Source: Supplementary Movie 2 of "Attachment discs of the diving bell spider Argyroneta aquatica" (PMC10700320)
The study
The water spider Argyroneta aquatica lives underwater and carries air on its hair-covered opisthosoma (abdomen). The authors use high-speed video, microscopy and pulling tests to study how it makes attachment discs, the patches of piriform silk that fix its dragline to a surface, and how strong they are.

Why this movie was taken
It follows the anterior spinnerets, which bear the spigots releasing piriform silk, during production of one disc. A living wild-caught spider is filmed in greyscale through a transparent substrate, apparently underwater; whether it was free-moving or fixed to a holder is not stated for this clip. There is one panel. Green and red are not stains but tracks added afterwards (ImageJ, MTrackJ), one per anterior spinneret; which colour is left or right is not stated. Recorded at 1000 frames per second, shutter 1/1000 s; the printed clock runs from -2394 to -1179 ms (about 1.2 s), shown in slow motion. There is no scale bar.

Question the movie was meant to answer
How do the two anterior spinnerets move, relative to each other and across the substrate, while an attachment disc is made?

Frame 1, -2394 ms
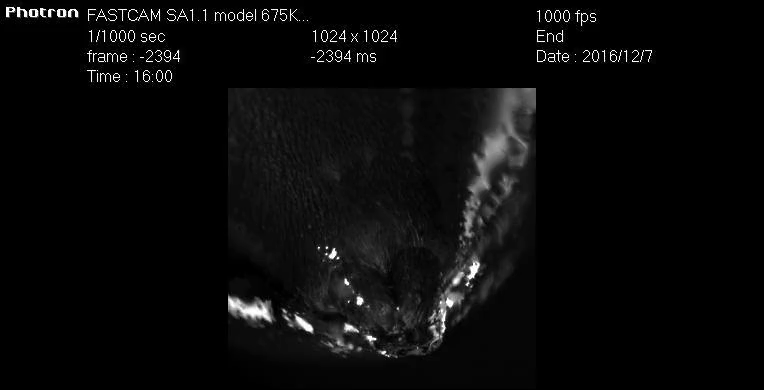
The spider's opisthosoma is held against the transparent substrate, so we look up at its underside and at the spinnerets near its rear tip. The paired anterior spinnerets carry the spigots of the piriform glands, whose secretion is a composite of fine fibres in a fluid cement that soon sets. They also bear the major ampullate spigots that supply the dragline. In other spiders, muscles and haemolymph pressure extend and swing these spinnerets, so that they lay looping piriform fibres over the dragline and bond it to the surface. *Argyroneta* must do this in water, where a wet surface hinders glue contact; the air carried by its hairs might help keep the spinning site dry, though this frame cannot test that. The tracks will show whether the two spinnerets move together, alternately or in opposition, and so how the disc is built up.

At this moment spinning does not appear to have begun. The abdomen shows its fine covering of hairs, and its bright, ragged margin is probably light reflected where the held air meets water. Rounded lobes near the tip are probably the spinnerets, lying close together. No track has been drawn and no disc can be made out, but a single frame cannot establish that they are still.

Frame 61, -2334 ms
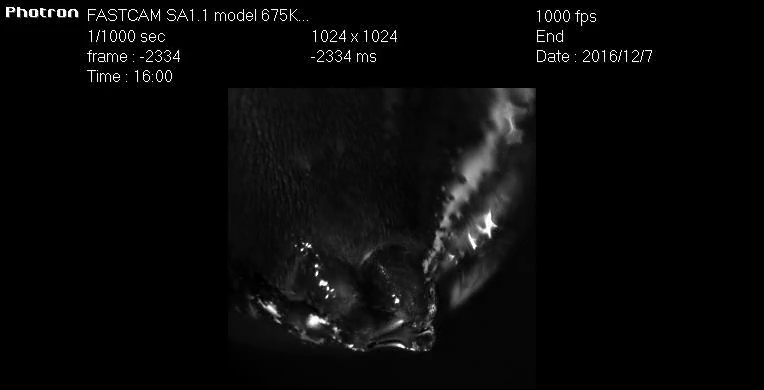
The spider is bringing its spinning apparatus into position, before any silk can be seen. Over 60 ms the two lobes near the tip, probably the anterior spinnerets, become fuller and more clearly outlined. The notch between them deepens, and one lobe broadens into a rounded dome. Muscle action and haemolymph pressure, which together move spinnerets in other spiders (PMC8046689), are probably erecting and spreading them toward the substrate, though a tilt of the abdomen could produce part of this change. The whole abdomen meanwhile shifts sideways by about half a spinneret width. That accounts for nearly all the sideways travel of the lobes, so the spider is positioning its body and the spinnerets have barely begun to swing apart on their own.

The boundary around the tip also reshapes: its ragged edge draws in beside the broadened lobe, and in the last 20 ms or so a smooth, bright curve forms at the tip. This is probably an air–water meniscus bending around the spinnerets, suggesting that air reaches the spinning site, but it does not show that the substrate is dry. With no tracks, fibres or repeated strokes visible, this looks like preparation rather than disc-building.

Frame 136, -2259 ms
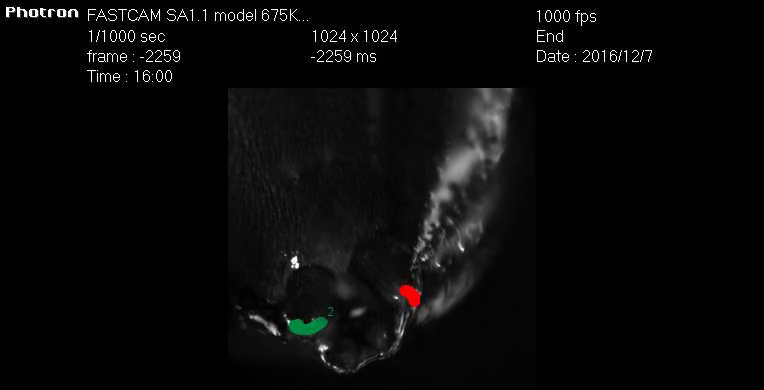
The spider has spread its anterior spinnerets and seems to begin the working strokes of the disc. In the first 40 ms the two lobes swing apart into separate cylinders, opening a midline space that shows a pale patch and, behind it, rounded lobes that are probably the other spinnerets. The tracks then start at the cylinders' tips, confirming these as the anterior pair.

Over the next 36 ms the strokes are unequal. One spinneret (green track) sweeps in a shallow arc toward the midline while the bright spot near its base barely moves, so it is swinging on its own muscles. Its partner (red) covers only about half that distance in a tight bend, ending slightly inward and forward; part of this may be body movement, as the abdomen's edge shifts the same way. Each probably draws piriform silk, though no fibres are resolved.

The presumed air–water boundary changes from a notched edge to a rounded bulge around the spinning field, probably as the spinnerets' rearrangement reshapes the air film.

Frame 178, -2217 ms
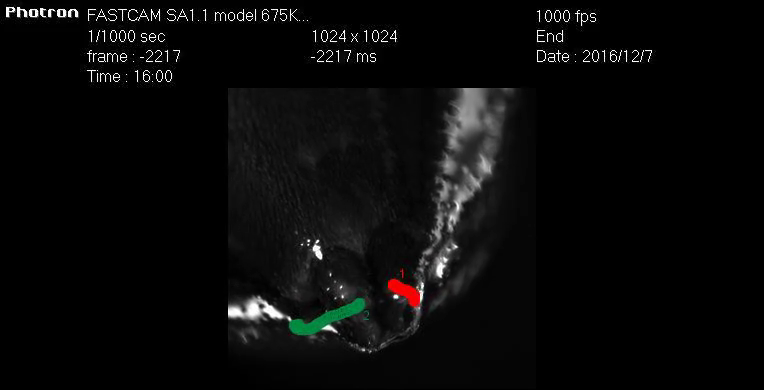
The spider brings both anterior spinnerets toward the midline, converging over the disc site while its abdomen also shifts. The green-tracked tip sweeps inward and forward mostly in the first 20 ms, then slows almost to a stop, probably nearing the end of its stroke. The red-tracked tip makes a shorter inward move with the same slowing.

The bright spot near the green spinneret's base now moves in nearly the same direction, so much of that long path is probably body movement. The red spinneret's tip moves inward although its base appears carried outward, so its muscles may be swinging it further than its track suggests.

The green spinneret now covers the pale midline patch, and bright points appear along its surface, possibly hairs or spigots catching light as it turns; no fibre is resolved. The presumed air–water boundary contracts around the tip and follows the departing spinneret, as a flexible air film would.

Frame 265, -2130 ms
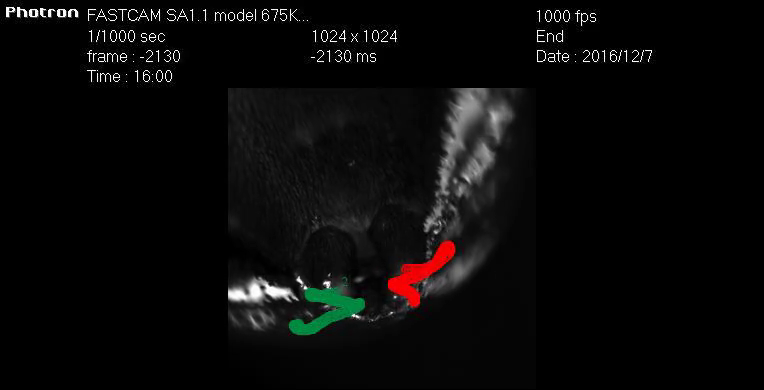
The spider reverses both anterior spinnerets and swings them apart, so they mirror each other across the midline; the earlier slowing was the end of the inward stroke. Most of this opening takes about 40 ms. The bright spot at the green-tracked spinneret's base barely shifts sideways, so the swing is probably driven mainly by the spinnerets' own muscles. Sideways, the two tips travel almost equally far, a little over one spinneret width each; the red-tracked path is longer because it also runs forward as that spinneret stretches out. Both almost pause at the outer side and then turn back. By the end each has covered well over half of the way to the midline.

The abdomen hardly sways but moves forward by nearly half a spinneret width, so the return strokes cross fresh ground. Repeated opposed strokes would let each spinneret spread looping piriform fibres over its own side of the disc. The presumed air–water boundary stretches beside the outswung tip and draws in as it returns, consistent with a compliant air film. Fine bright lines appear there meanwhile; they may be folds in that film or silk strands, and the movie cannot distinguish them.

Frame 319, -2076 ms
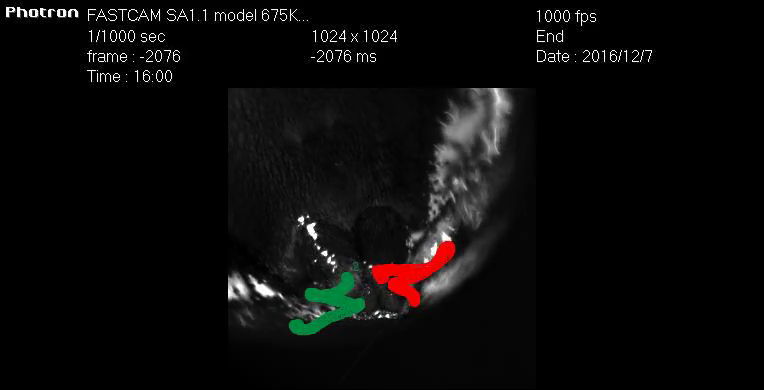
The spider closes its anterior spinnerets again: they reach the midline about 130 ms after the previous closure did, having swung out and back in between. The red-tracked tip makes most of its return in the first 20 to 30 ms, then slows and hooks slightly rearward and outward. The green-tracked tip moves inward and forward over a similar time, then only inches further. While they converge, the abdomen drifts toward the green side by only about a quarter of the red tip's travel, and the green spinneret moves against that drift. Muscles acting on each spinneret therefore probably drive the closing stroke.

The paths retrace in part but end at new places, as expected if successive silk loops are laid beside earlier ones. A faint line appears behind the tip in about the last 20 ms, on substrate that was already uncovered and looked empty before. That favours a thread coming into the light, perhaps the dragline, over a scratch; fibres are still unproven. Bright points spread from base to tip along the green spinneret's outer side, probably hairs or the air–water boundary catching light as it tilts. The presumed air film also reshapes beside the inswung red spinneret.

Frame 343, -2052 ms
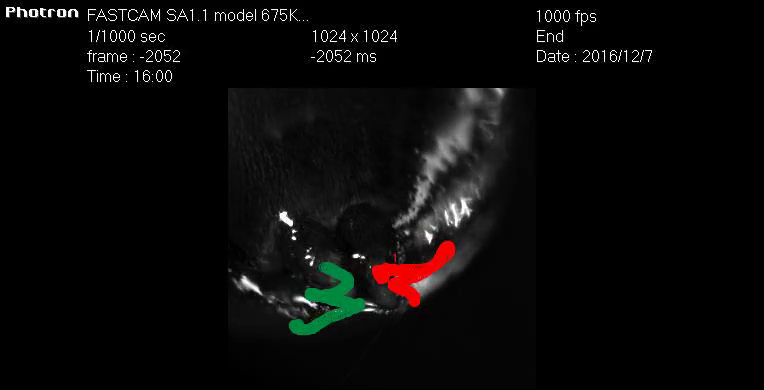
The spider now shifts its abdomen toward the green-tracked side, and this rather than a fresh swing accounts for most of the green spinneret's travel. That tip turns outward and slightly forward at a fairly even pace, while the bright spot at its base and the base of the red spinneret move sideways nearly as far. The red-tracked tip hardly moves against the substrate, although part of its path may hide under the earlier track. Since the body slides away beneath it, this spinneret must be swinging or extending outward relative to the abdomen.

The pair is therefore probably reopening, with body movement adding to one stroke and cancelling the other. Such shifts would place the next loops on new ground, widening the disc unevenly.

The presumed air film creases into bright streaks beside the red spinneret's base, probably because the abdomen drags it along. The faint line behind the tip hardly moves while the abdomen slides by, so it is not attached to the moving body along its visible length. An anchored thread remains likelier than a mark on the substrate, since that ground looked empty before.

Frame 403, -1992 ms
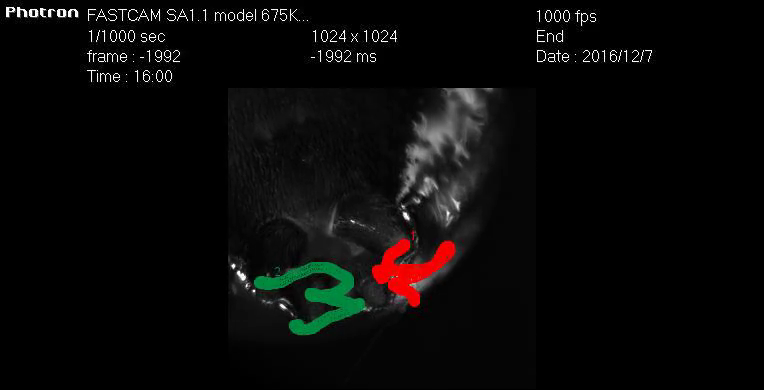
The spider opens its anterior spinnerets again, completing the swing that had just begun: the two tips move apart, fastest in the first 30 ms or so, then creep, and the green-tracked one starts back in the last 10 ms or so. Over the substrate the strokes look unequal: the green tip sweeps far outward and bends slightly rearward, while the red-tracked tip takes a path about half as long, outward and forward. The abdomen keeps drifting toward the green side, however. Allowing for that, the two spinnerets swing by more similar amounts relative to the body, so body sway probably makes much of the inequality rather than a weaker muscular stroke on one side. They mirror each other sideways but not front to back, which may reflect a slight turn of the abdomen.

Both spinnerets stand apart as separate domes, uncovering the pale midline area, and the red one lengthens into a cylinder leading to its tip.

A second opposed opening supports a repeating muscular cycle that would lay piriform loops on each side, although no fibres are resolved. The presumed air–water boundary narrows to a bright thread-like edge along the red spinneret, probably as the film refolds around it.

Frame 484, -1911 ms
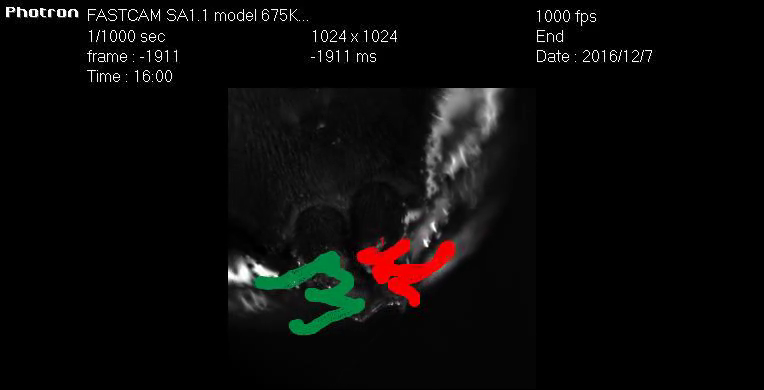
The spider closes its anterior spinnerets for a third time, roughly 155 ms after the previous closing began, which strengthens the case for a rhythmic muscular cycle. Both tips converge mainly in the first 40 ms; the red-tracked spinneret turns from an oblique cylinder to a dome, probably because it now points more nearly at the substrate.

The red tip then almost stops while the abdomen slides toward its side, so this spinneret must still be swinging inward relative to the body. It seems to start back outward only at the end. That body shift, about half a spinneret width in all, probably helps carry the green-tracked spinneret inward, reversing the earlier shift toward the green side.

On both sides the inner turning points now lie progressively further forward, so any piriform loops would be laid in stepped rows rather than on top of one another. Bright points again cross the green spinneret during closure and then fade, favouring hairs or a tilting air–water boundary over lasting silk. The faint line behind the tip dims and, near the end, shifts a little sideways on the substrate. A mark would not move, so this is probably a thread, perhaps the dragline.

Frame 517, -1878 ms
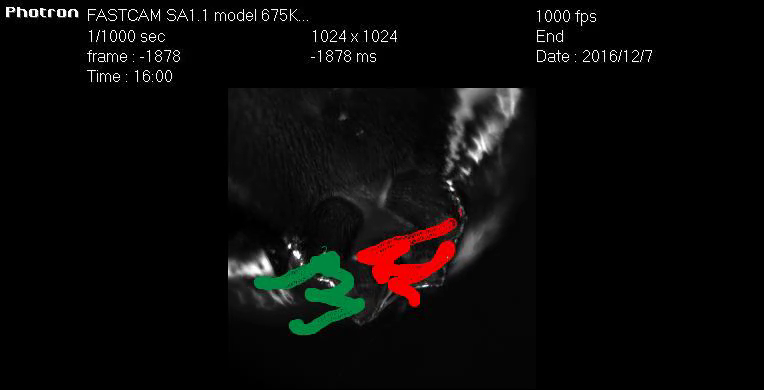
The spider swings its red-tracked anterior spinneret outward again, the third opening, about 140 to 150 ms after the second began. The tip speeds up midway and slows toward the end, sweeping outward and forward as its dome turns into an oblique cylinder. Marks on the abdomen shift the same way by about a third of that distance, so the spinneret's own muscles probably drive most of the stroke.

The green-tracked tip also moves outward, back over ground it has already crossed, but only about a third as far as the red one. Its base meanwhile rides with the abdomen in the opposite direction. Relative to the body, therefore, the two spinnerets swing by similar amounts. This mirrors the earlier episode in which the red tip held its place, and suggests that the abdomen's sideways sway alternately lengthens one spinneret's stroke over the substrate and shortens the other's.

The new red path lies forward of the previous outward stroke, consistent with stepped silk rows, although fibres remain unresolved. The presumed air–water boundary is drawn into a thin line around the red tip, as a pliable film would be.

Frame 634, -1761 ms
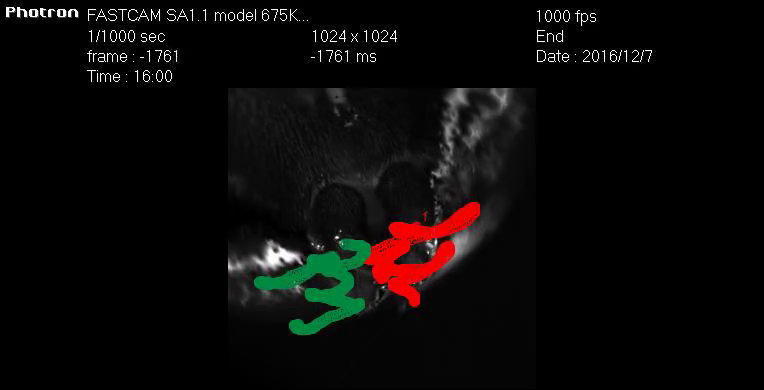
The spider completes another opposed cycle. The red-tracked spinneret lingers at its outer limit for about 20 ms, then sweeps inward mostly within 40 ms, shortening from an oblique cylinder to a dome. The green-tracked one swings inward alongside it. After about 20 ms near the midline both reverse and have so far moved apart by similar distances, roughly half a spinneret width each; the red tip's part of this runs back over its own track. This closure began about 150 ms after the previous one, so the rhythm holds. Abdominal marks shift sideways far less than the red tip, so the spinnerets' own muscles probably drive the closing stroke.

The abdomen also moves forward, by roughly half or more of the red inner turning point's advance. Body movement is therefore probably helping step successive rows across the substrate. The green tip now reaches ground near an earlier red turning point, so loops from both sides could overlap and bind the disc along its midline, although no fibres are resolved.

The presumed air film crumples inward beside the retracting red spinneret, again behaving like a compliant layer.

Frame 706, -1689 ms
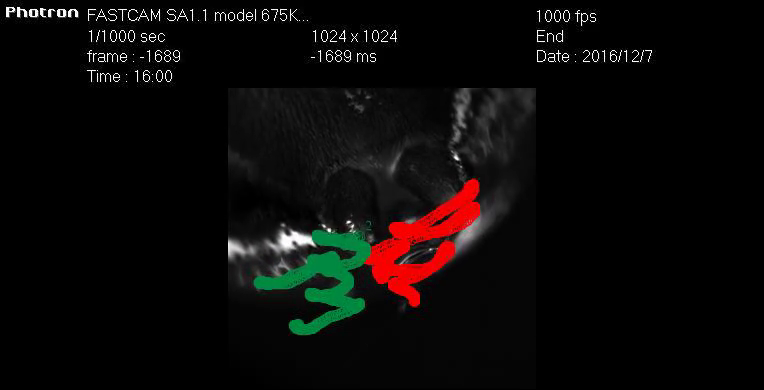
The spider completes a fourth opening and is already about halfway through closing again; this closure began about 140 ms after the last. Both tips swing apart over roughly 36 ms and then nearly stop. The green-tracked spinneret reaches its outer limit first and creeps back, while the red-tracked one keeps inching outward for about 20 ms longer. Both then speed inward almost together, so the pair mirrors each other closely during the fast stroke and differs mainly in how long each lingers outside. The abdomen moves sideways far less than either tip, during both opening and closing, pointing to the spinnerets' own muscles. It does step forward, by about a third of a spinneret width.

The red spinneret's new outward path runs nearly parallel to the last and ahead of it, again suggesting stepped rows. Fine curved lines now sharpen on ground it has already crossed, holding position while the abdomen moves. This is the best hint yet of deposited piriform silk, though a fold in the air–water boundary remains possible. The streak along its flank appears only while it is extended, probably a glint from hairs or trapped air.

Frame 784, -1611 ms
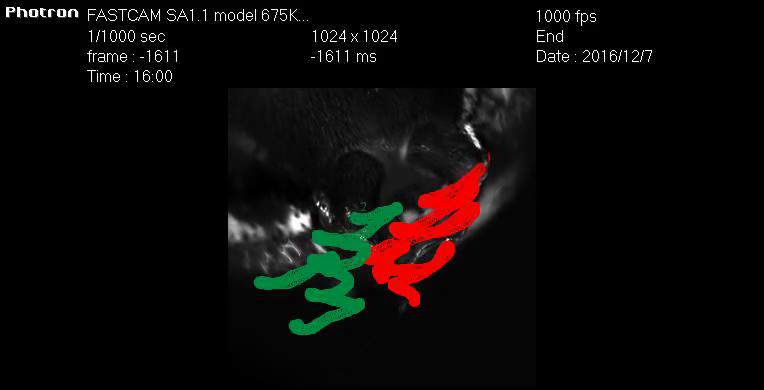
The spider completes its fifth closure and is well into another opening. Both anterior spinnerets sweep inward, mostly within about 25 ms, and the green-tracked one also goes well forward. They pause near the midline for roughly 10 ms, then part again at similar speeds, each covering about one spinneret width sideways by the end. They leave the midline about 140 ms after they last did, so the muscular rhythm continues unchanged.

A mark on the abdomen moves forward out of view with little sideways drift. The body is therefore probably carrying the spinning field onto new ground while the spinnerets' muscles drive the sideways strokes. The green tip first partly retraces its path, then leaves it on a more forward line, while the red tip ends forward of its earlier outer limits, as expected for stepped, partly overlapping loops.

The curved lines I took as the best hint of silk fade during closure and return altered. A changing air–water fold now seems at least as likely, although changing reflections could hide real fibres.

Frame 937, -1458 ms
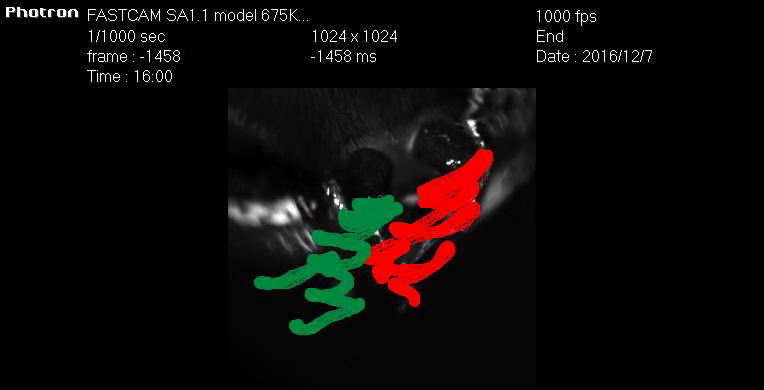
The spider finishes one opening, closes both anterior spinnerets, holds them near the midline and spreads them again, but now gains little forward ground. The spinnerets are still outswung about 25 ms into the interval, come together over roughly the next 30 ms, then stay nearly closed for about 20 ms before parting. The red-tracked one slows at its outer side, while the green-tracked one has already turned and is moving inward by the end. The muscular rhythm has quickened a little: this cycle takes about 110 to 130 ms, where earlier ones took about 140 to 160.

What also changes is the stepping: the green-tracked strokes are short and heap into one patch, and the red-tracked ones pack against the previous rows. Abdominal marks advance only slightly, fitting the idea that body movement sets the row spacing. If piriform silk is flowing, the spider is probably now thickening this part of the disc.

The red spinneret ends as a rounded dome rather than a long cylinder, perhaps pointing more steeply at the substrate. The curved lines behind it again fade on closure and return on opening, which favours an air–water fold over fixed silk.

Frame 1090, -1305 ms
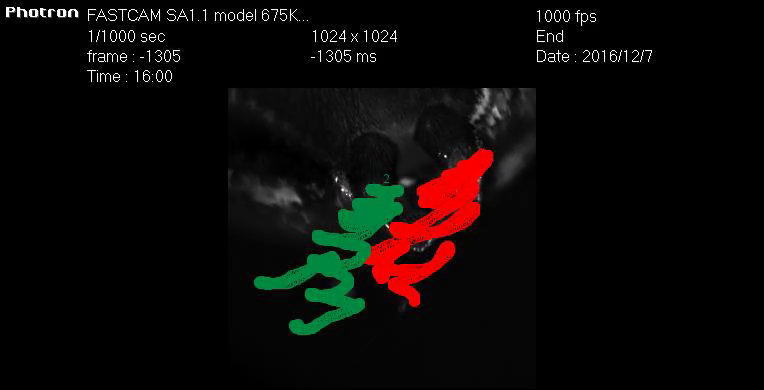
The spider makes one more closing and opening cycle, with a quick closure and a slower, shorter reopening. Both spinnerets are inswung within about 30 ms and stay near the midline for roughly another 20 ms. They then part over some 60 to 70 ms. This is no longer than earlier openings from turn to turn, but the tips cover less ground: under one spinneret width for the red-tracked one and about two thirds of a width for the green, so they move more slowly. Both then start inward again, the red tip by about half a width before the end. One cycle still lasts roughly 120 to 155 ms, so the muscular rhythm apparently persists while stroke width shrinks.

The green spinneret adds a short row just forward of the last, so stepping has slowed rather than stopped. The red one mostly retraces covered ground. Any piriform silk released now would reinforce a narrow forward patch, perhaps as the disc nears completion.

The presumed air–water margin beside the green spinneret dims sharply during the late opening. The abdomen may be tilting or lifting, changing the air film or merely its reflection; detachment is not visible.

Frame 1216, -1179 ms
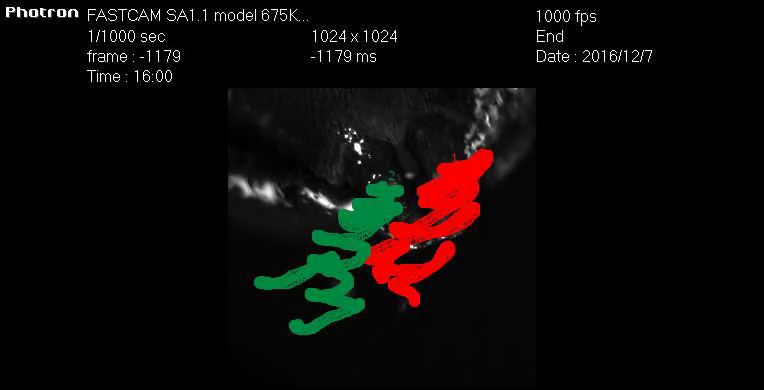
The spider completes a last, slow inward stroke and then stops the disc-building rhythm. The closing stroke already under way ends by about -1250 ms, having taken the red-tracked tip some 75 to 95 ms from its outer limit, where earlier closures mostly took about 40 to 60 ms. The tips then stay almost still for the remaining 70 ms, whereas earlier pauses at the midline lasted no more than about 30 ms before the next opening. The two domes lean closer together meanwhile. The motor rhythm has probably wound down, as expected if the disc is nearly finished. However, the movie ends without showing a taut dragline or the spinnerets lifting away, so a pause remains possible.

The abdomen does not advance, so no new row is started. The presumed air–water margin beside the green-tracked spinneret brightens again and reaches its flank, so the earlier dimming did not mean lasting loss of air. Bright points gather at that spinneret's base, probably hairs or trapped air catching light as the surface tilts.

Overall, the spinnerets moved as a mostly opposed pair, while body movement stepped their strokes forward and sometimes sideways. The deposited silk itself remains unresolved.

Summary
The spider builds an attachment disc by pressing its abdomen tip to the substrate and swinging its paired anterior spinnerets, which in spiders bond the dragline with looping piriform fibres in cement. It positions its body and spreads them from -2394 to about -2300 ms, before tracking begins. They then converge and part seven times, mostly as mirror images, at roughly 115–160 ms per cycle (about 7 per second). Their muscles probably drive most sideways strokes, while forward body movement steps the rows onward and sideways sway lengthens or shortens individual strokes. From about -1600 to -1300 ms, strokes shorten and rows crowd together. The last closure is slow and ends by about -1250 ms; the tips then stay nearly still until -1179 ms, with the abdomen roughly two and a half spinneret widths further forward than at the start. The presumed air–water boundary reshapes around them throughout. No silk is clearly resolved in the disc, so its completion is inferred.

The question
The movie answers the question clearly for movement in the substrate plane, but only partly for how the disc forms. The two anterior spinnerets move mainly in opposition sideways, closing and opening together rather than swinging to the same side. Timing and amplitude are not perfectly matched: in two openings the green-tracked one turns back about 20 ms before the red (about -1869 against -1848 ms, and -1728 against -1707 ms), though the fast strokes nearly coincide. Across the substrate, each traces a zigzag advancing toward the spider's front, beginning by -2130 ms, widely spaced at -1911 ms and packed by -1179 ms. Substrate contact, silk release and loop structure remain unseen here. In the paper's companion recording of disc spinning, fine angled threads stay on the substrate after the spinnerets pass, so strokes like these probably do lay silk. One disc cannot establish variation.

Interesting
First, body sway explains much of the irregular zigzag. At about -2052 ms it nearly cancels the red spinneret's stroke over the substrate, and at about -1878 ms it lengthens the red stroke and shortens the green. Measured against the abdomen, the strokes before -1600 ms are much more even, about 1.0 to 1.4 spinneret widths on each side. The spinnerets may therefore run a stereotyped motor pattern, with the body placing it. I am moderately confident; tracking tips against abdominal landmarks in many discs, in free and restrained spiders, would test it.

Second, later strokes shorten, to about 0.9 width (red) and 0.6 (green) in the last opening, while the cycle does not lengthen consistently: it runs at about 140–160 ms early and mostly 110–130 ms later. The motor rhythm may be set separately from stroke width and body advance, thickening the forward part of the disc. The crowding is clear, its function a guess; matching tracks to electron micrographs and local thickness of the same disc would test it.

Third, the presumed air–water boundary bends with the spinnerets, and curved lines there fade on closure and return on opening. A compliant air film may keep the glue site dry, though fibres or reflections could contribute. A separate faint line behind the tip appears at about -2095 ms on ground that looked empty and later shifts sideways, so it is probably a thread, perhaps the dragline. Confidence is low for the film; dyed water, interference imaging, or removing the air before pull-off tests would help.

